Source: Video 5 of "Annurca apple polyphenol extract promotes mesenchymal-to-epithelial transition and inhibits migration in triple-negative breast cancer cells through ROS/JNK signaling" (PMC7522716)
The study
The authors work with two human triple-negative breast cancer cell lines, MDA-MB-231 and MDA-MB-468, and test what a polyphenol extract of Annurca apples (APE) does to their migration. Confluent cell layers are scratched with a pipette tip to leave a straight cell-free strip (the wound), washed to remove debris, and filmed with or without the extract.

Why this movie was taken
It is the untreated control for MDA-MB-468, to be compared with movies of the same line at three extract doses. No extract is present. Single panel, phase contrast, 5x objective, monochrome camera; there is no fluorescent marker. Cells were kept at 37 °C and 5% CO2 in medium with serum. One frame every 20 min, from 00:00 to 28:00 h:min on the printed clock. Scale bar 200 µm. The authors measure the area of the cell-free region in each frame, relative to its starting area.

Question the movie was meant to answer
How do the wound edges and the cell-free area behave over time in untreated MDA-MB-468 cells, and at what pace does any change occur?

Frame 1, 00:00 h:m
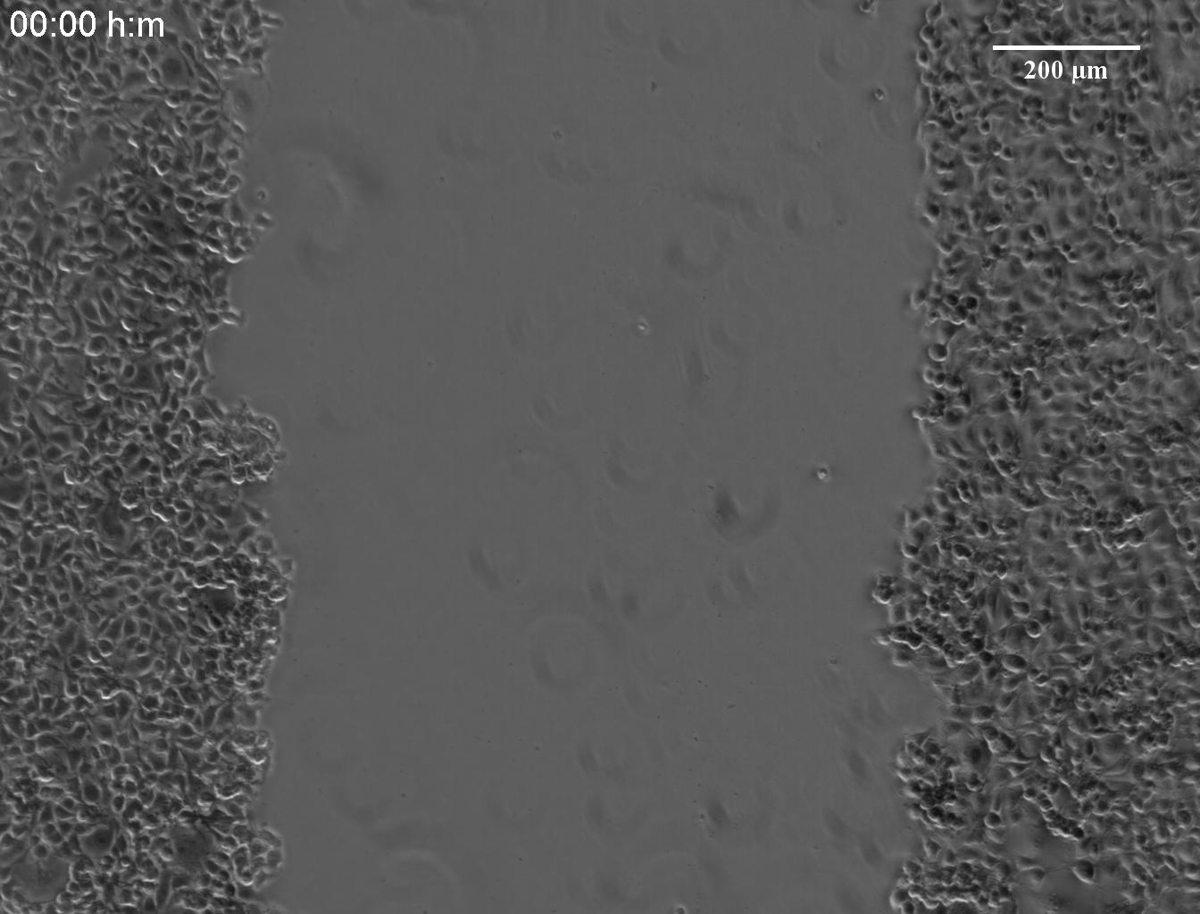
The system is two facing sheets of MDA-MB-468 cells, a basal-like triple-negative breast cancer line that has high EGFR and keeps E-cadherin, which restrains single-cell migration: lowering it makes these cells migrate more in a Transwell assay (PMC5530912). Scratching removes neighbours on one side, so cells at the margin lose contact restraint. Such cells normally polarise toward the free space, drive out lamellipodia through Rac- and Arp2/3-dependent actin assembly, grip the substrate through integrins and pull followers along by their junctions; growth factors in the serum sustain this. Over 28 h division can also add cells, so closure will reflect mainly migration plus some proliferation and spreading. Without extract, this movie sets the line's baseline pace.

At time zero the sheets are freshly wounded and have not yet visibly responded. They are dense, with small polygonal to rounded cells packed together, and the strip between them, roughly 780–980 µm wide (mean about 880 µm), holds almost no cells. The margins are ragged, and the close-up shows clumps of rounded, refractile cells there, probably detached or folded back by the tip, with no broad lamellipodia resolvable at 5x. The notches and bulges therefore record how the layer tore, not leader-cell advance, and are the starting line for judging movement.

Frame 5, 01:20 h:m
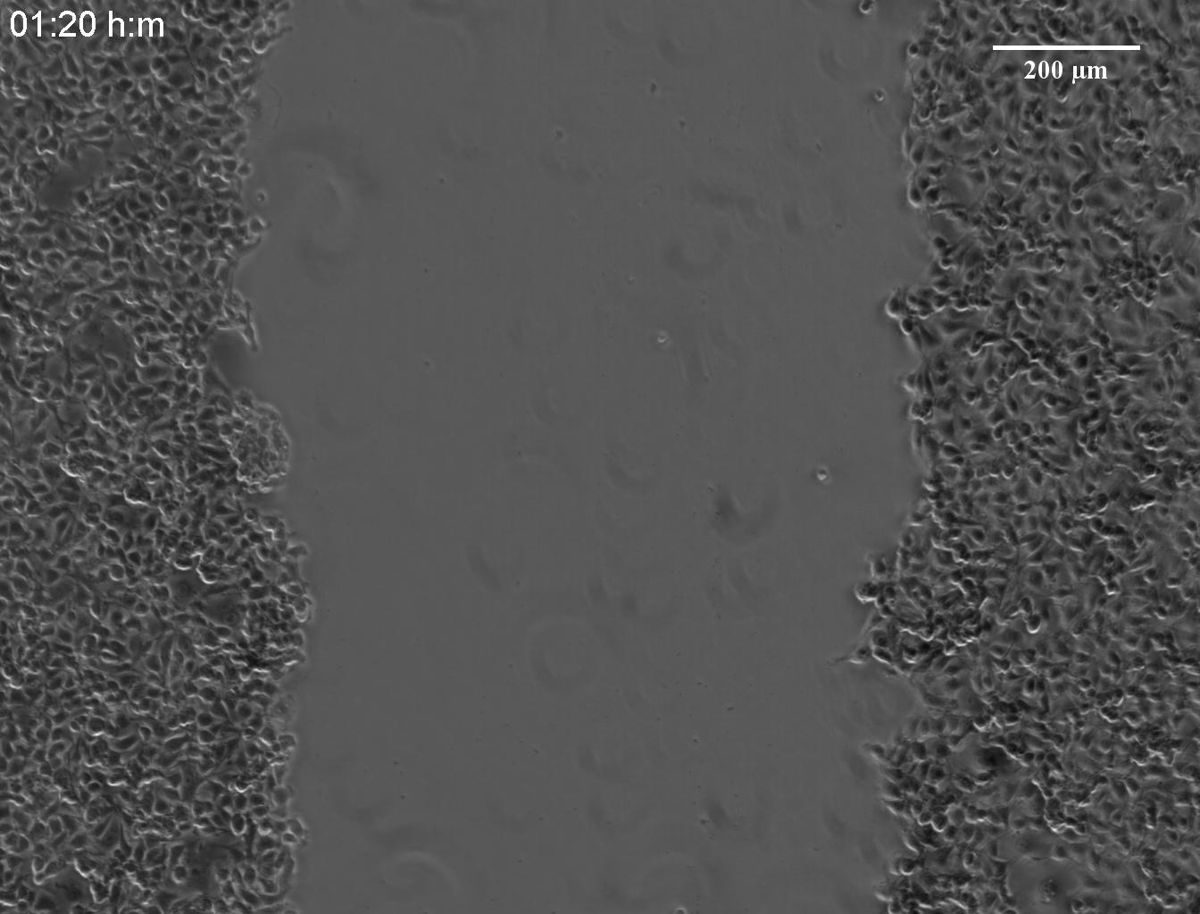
Both sheets have begun to move into the wound with little delay, each advancing as a connected front. Against attached specks that stay put, most of each margin has gained roughly 10 to 35 µm in 80 min, narrowing the gap by about 5%. The advance is small but builds up over successive frames. At this speed, division can contribute little; margin cells are probably re-spreading and starting to crawl, with actin protrusion and new integrin adhesions as the likely drive.

Progress is uneven. On the right sheet, cells are filling the deep notch, and a cell at the tip of the neighbouring bulge has extended a thin process over the bare substrate. On the left, margin cells reach partly across a notch, while the rounded clump beside it stays compact, which fits loosely attached, damaged cells. No cells have broken away into the gap, consistent with retained junctions, though pressure from the crowded layer behind could also help push the edges outward.

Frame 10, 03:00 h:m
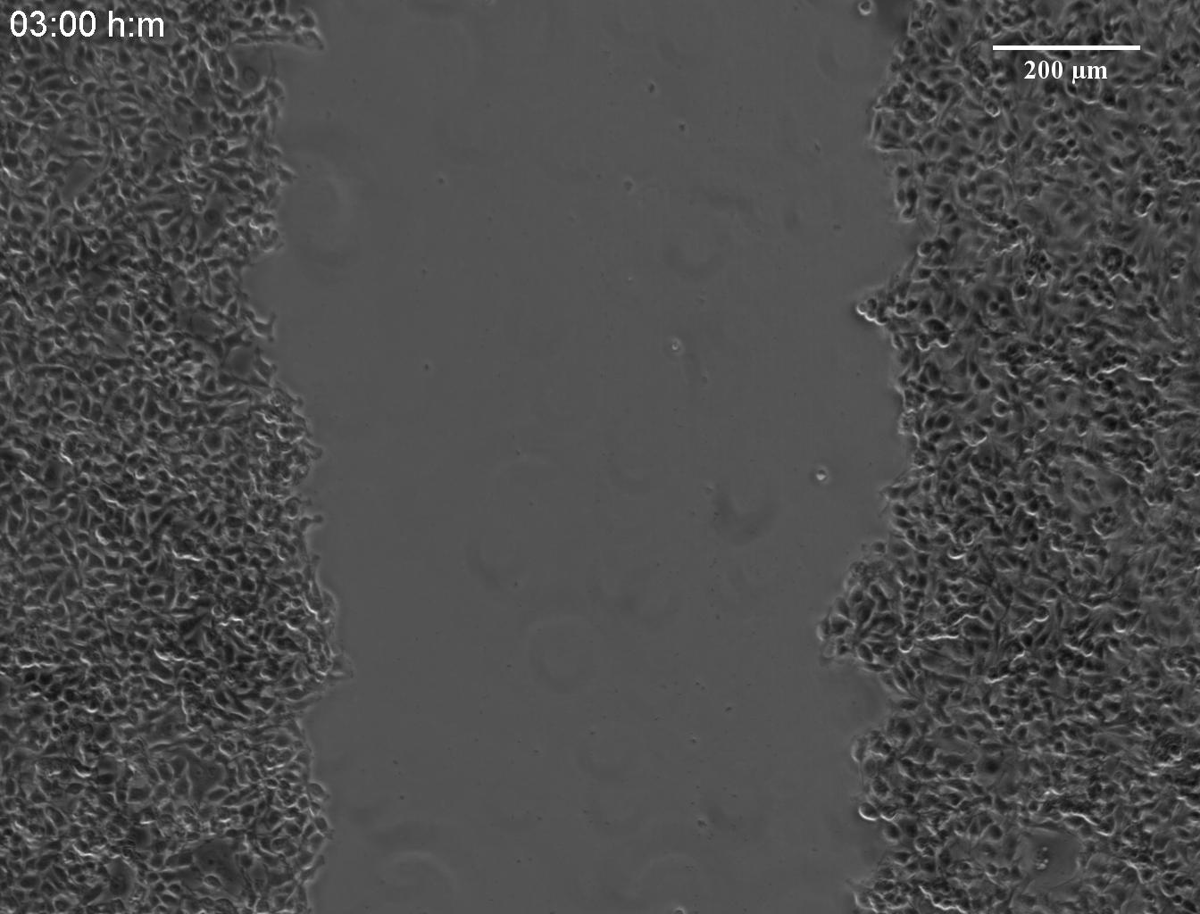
Both sheets keep advancing as connected fronts, at a steady or slightly faster pace. Most of each margin gained roughly 15 to 55 µm in 100 min, narrowing the gap by about another 8 to 10%. With no cells set loose, this suggests junctions keep transmitting pull, or that followers move in behind the front; these frames cannot separate the two.

Small multicellular points now form on both sides, such as the short row of cells near the top of the left sheet and the small tip on the right. On the right bulge, the thin process gave way first to a pointed tip and then, by 03:00, to a broad, blunt front as neighbours drew level. Leadership there is probably brief and shared rather than fixed in one cell.

Cells also closed the left notch, and the compact clump beside it merged into the sheet, so I was probably wrong to call it damaged: enough of its cells seem to have re-spread, or neighbours grew past it.

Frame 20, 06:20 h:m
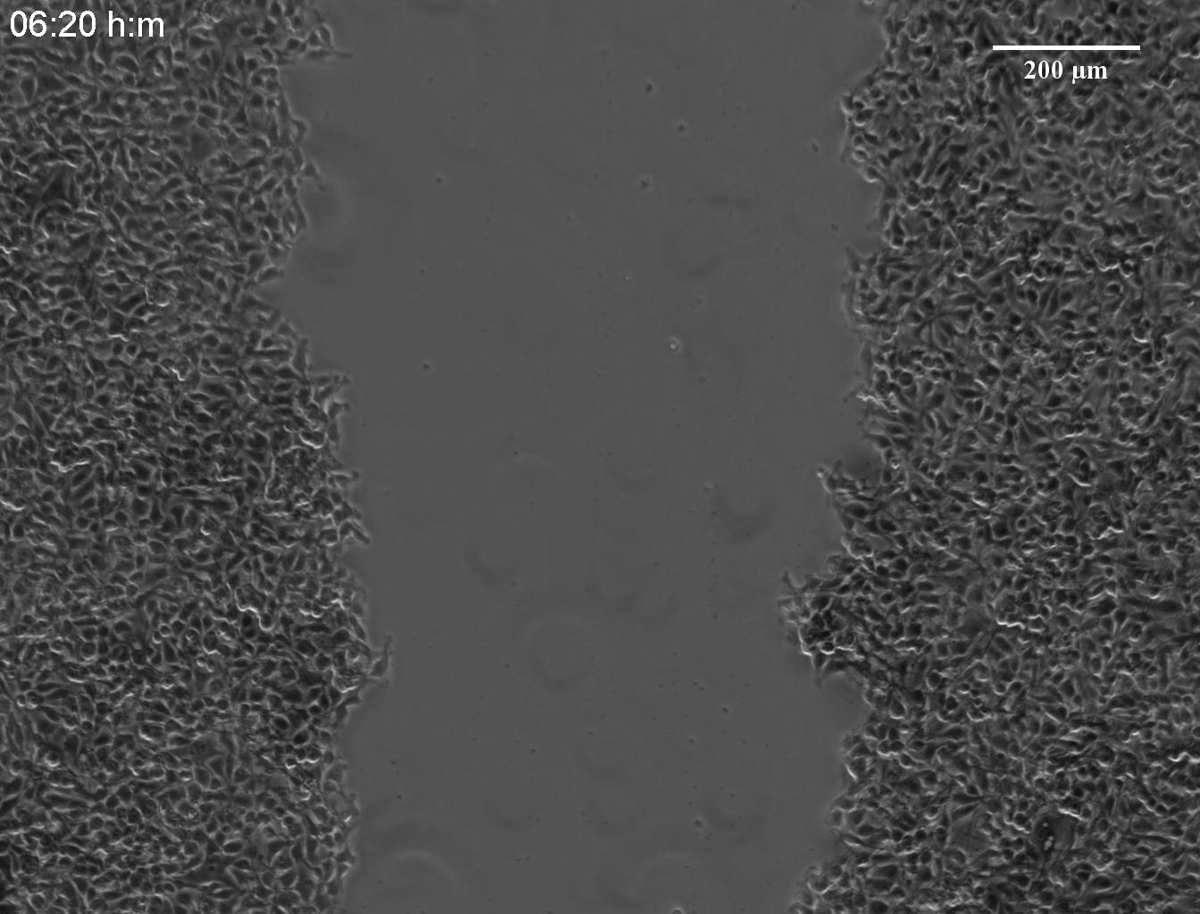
The two sheets keep advancing as connected fronts, but more slowly than before: each side averaged about 14 µm/h, against nearly 20 in the previous interval. Most of each margin gained about 25 to 65 µm in 200 min, and the gap narrowed by roughly another 12%. The brief early acceleration has therefore not held; release of crowding and re-spreading just after wounding may have added to it. Cells behind the margins remain closely packed, so followers, perhaps with some new daughter cells, seem to replace those that move forward, rather than the sheet simply stretching.

Margin cells now look more elongated and spiky toward the bare substrate, as expected of polarised cells with actin-driven protrusions, though 5x cannot resolve lamellipodia. The small upper tip on the right sheet stalled and its neighbours drew level, which supports brief leadership. The larger right bulge and the lower left point stayed ahead, so some multicellular leads persist for hours. The upper left notch lags, perhaps through weaker local traction. No cell has visibly detached into the gap.

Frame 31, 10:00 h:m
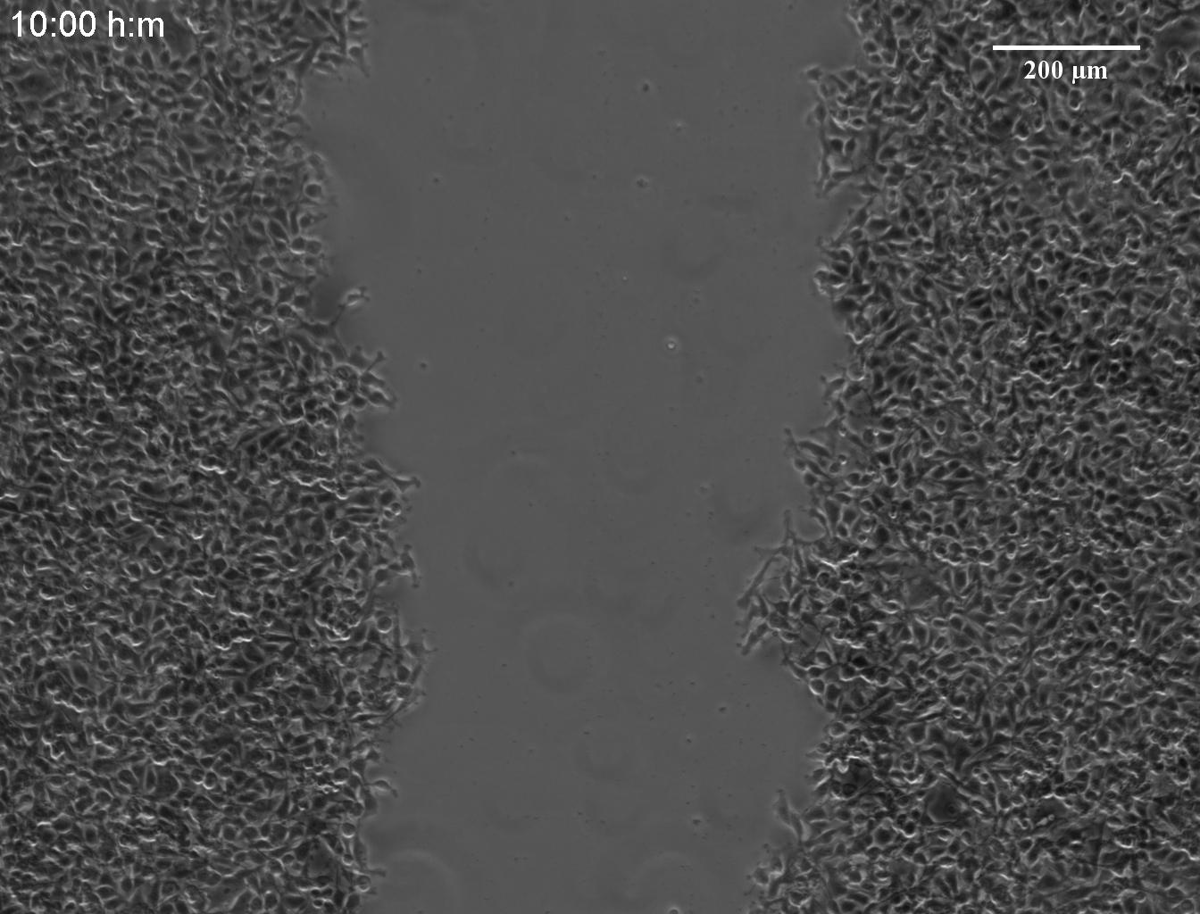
The two sheets keep closing at a nearly constant speed: most of each margin gained about 20 to 80 µm in 220 min (about 14 µm/h per side). The gap narrowed by another 15% or so and is now roughly a third narrower than at the start. Because the followers stay densely packed, the fronts do not seem to be running short of cells; migration probably still dominates, with division topping up numbers.

I had suspected weak traction in the upper left notch, but this now looks at most temporary: its cells have caught up, and a short, thin-stalked projection reaches into the gap. On the right sheet, the pointed group above the bulge briefly enclosed a small bare pocket, which neighbours then filled. The bulge still leads, but its compact tip has opened into elongated, spindle-like cells whose outline changes repeatedly, consistent with cycles of protrusion and retraction. Their junctions may be looser there, yet no cell has clearly broken free.

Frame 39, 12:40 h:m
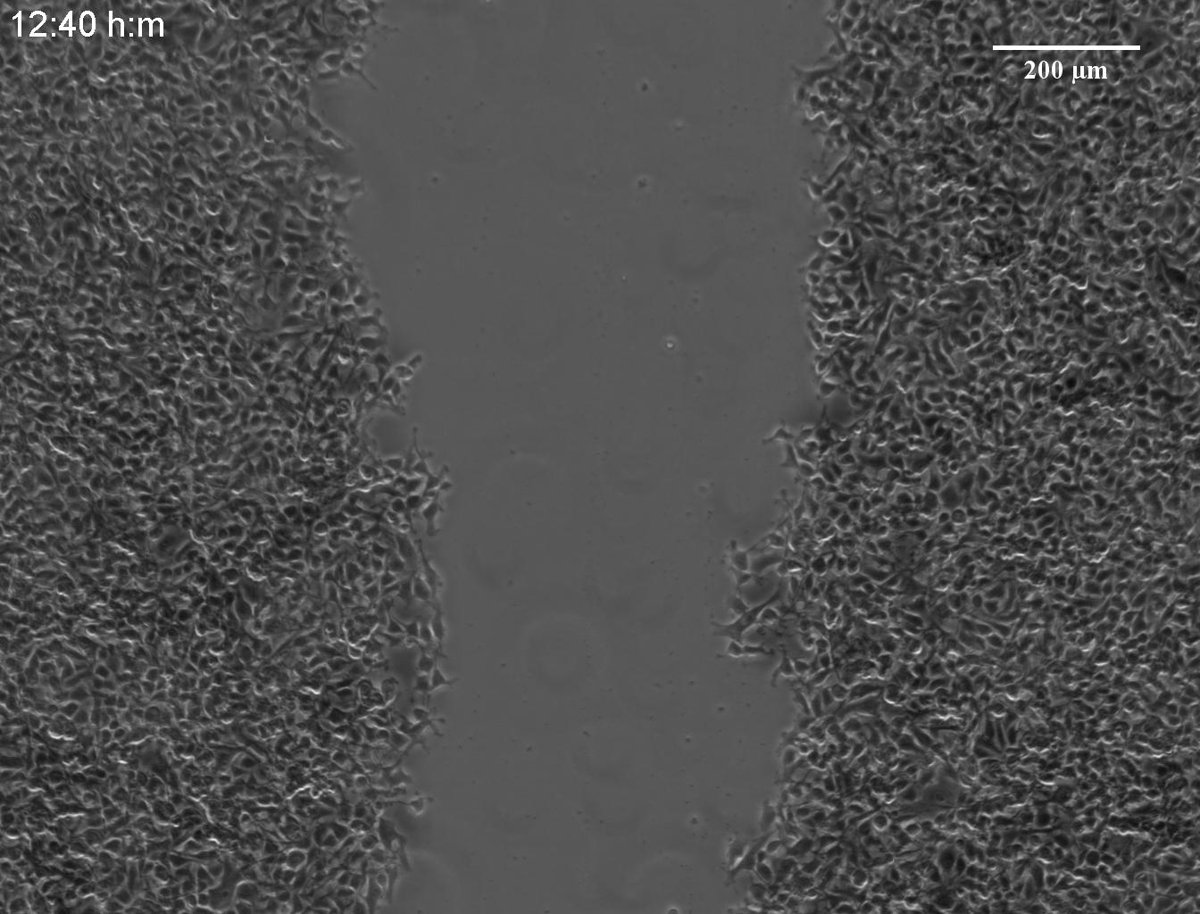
The sheets are still closing at a near-constant overall pace, about 13 µm/h per side, but the two sides now contribute unequally. The left margin gained about 43 µm on average in 160 min, the right only about 28 µm. The gap narrowed by roughly another 12% and is now a little over 40% narrower than at the start. Both sides share the same medium, so the difference probably reflects local packing, adhesion or protrusion; it may even out.

The left sheet has absorbed the thin-stalked projection in its upper notch as neighbours came level, so such extensions seem to precede collective filling rather than escape. Small smooth areas just behind the left edge and within the right bulge may be bare pockets bridged by margin cells, or very flat cells.

The bulge stays ahead, but its membership of shapes keeps turning over: the spindle cells along its upper side shortened into branched ones, while from about 11:40 another cell stretched out lower down into a long, tapered arm rooted in the sheet. That favours reversible shape change over lasting loss of junctions. No cell has clearly detached, and the followers remain dense.

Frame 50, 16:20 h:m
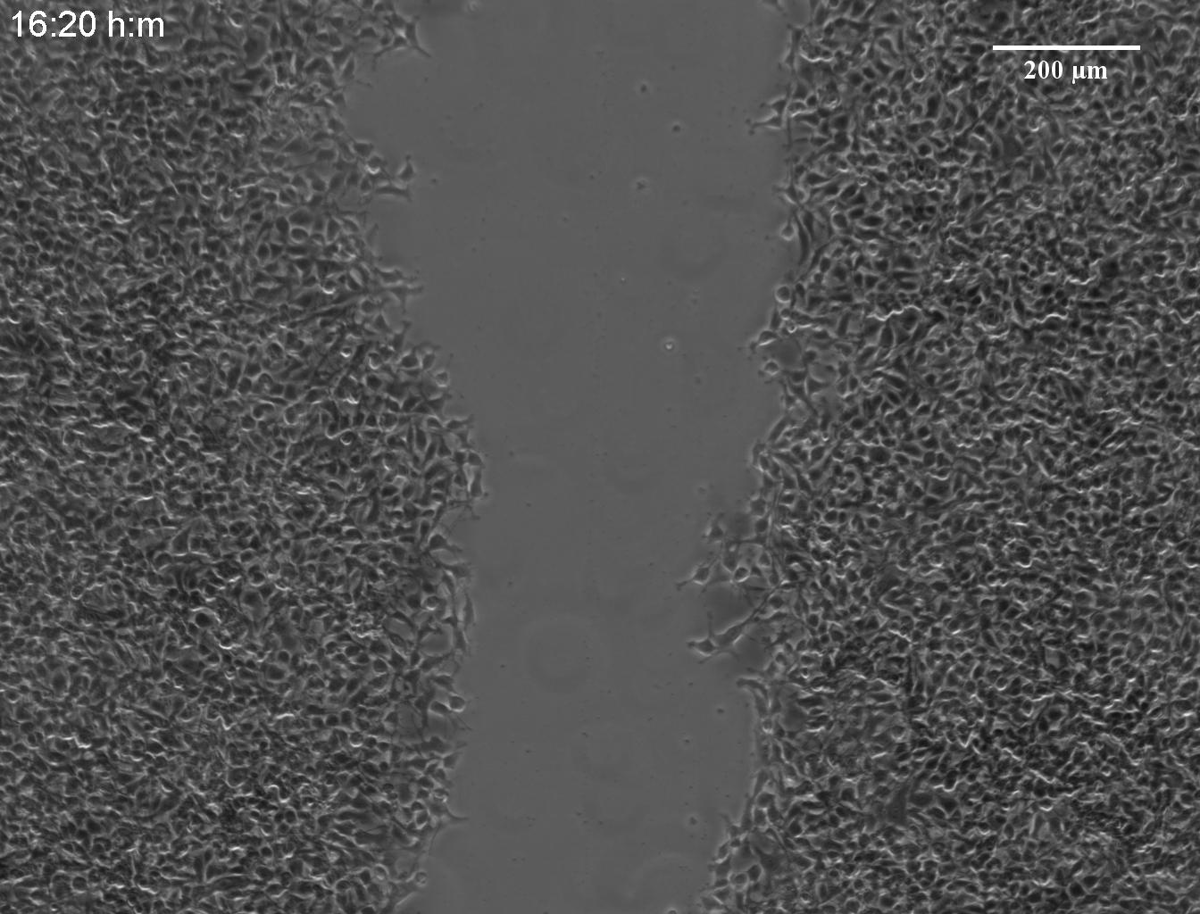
The two sheets keep closing, only slightly more slowly than before, and the imbalance between them has narrowed but not gone. The left margin averaged about 13 µm/h and the right about 10 over 220 min, leaving the gap about half its starting width. Much of the right side's remaining lag lies around its bulge, which gained little while the margin above it advanced as fast as the left; local protrusion or packing is therefore a likelier cause than a weaker sheet. The fronts are still too far apart to touch and inhibit each other.

Cells have filled the left mid-margin notch and the notch above the right bulge, which fits collective filling. The uppermost left recess lags between two new projections.

The right bulge has opened into elongated arms with smooth areas between them, so its branching recurs, but its cells remain linked to the sheet. At 15:40 two rounded cells of equal size sat touching within it, then flattened again within about 40 min, as daughters of a division would, though 5x cannot confirm this. The followers stay dense.

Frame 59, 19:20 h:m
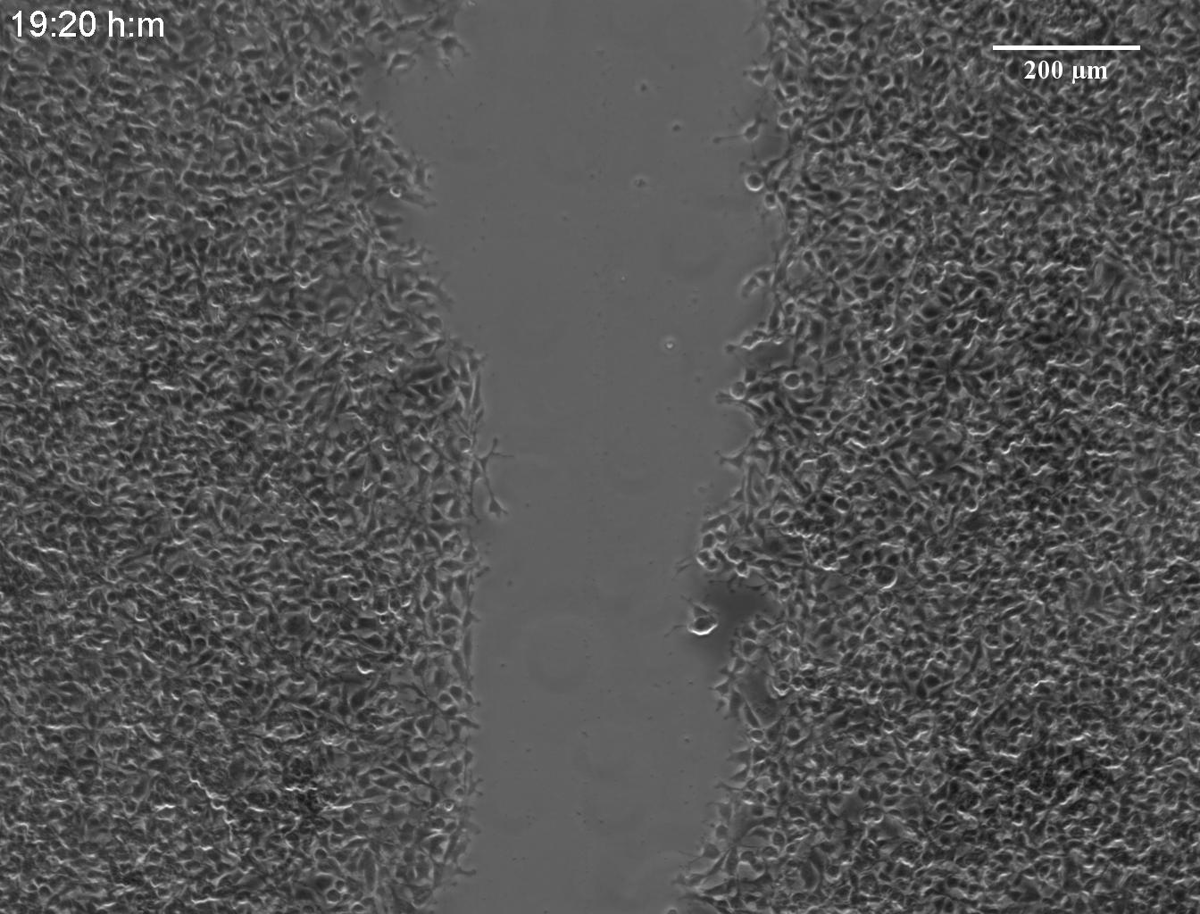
The two sheets keep closing the wound, a little more slowly: each side averaged about 10 µm/h. The gap narrowed by roughly another 15%, to a little over 40% of its starting width. The fronts are still some 250 to 550 µm apart, so contact inhibition is unlikely to explain any slowing. The lower left margin has straightened as neighbours drew level, while mid-margin a branched cell probes ahead. The uppermost left recess still lags.

The right bulge has stalled as the margins above and below it advance, and its leading cells round up. One rounded brightly at 18:00 and by 19:00 was a touching pair, so it very probably divided; the pair has joined a cluster of small rounded cells. The cell at the tip retracted its long arm and rounded by 18:20, staying round for about an hour with fine processes still attached. Entry into mitosis would explain this, but loss of adhesion would look similar. Rounding cells give up traction, which may be why the bulge stopped leading.

The smooth area behind the tip cell has darkened, but it fades into the open gap without a visible edge. It could be a thin lamella or bare substrate shaded by the cells around it, so what still links the tip cell to the sheet is unclear.

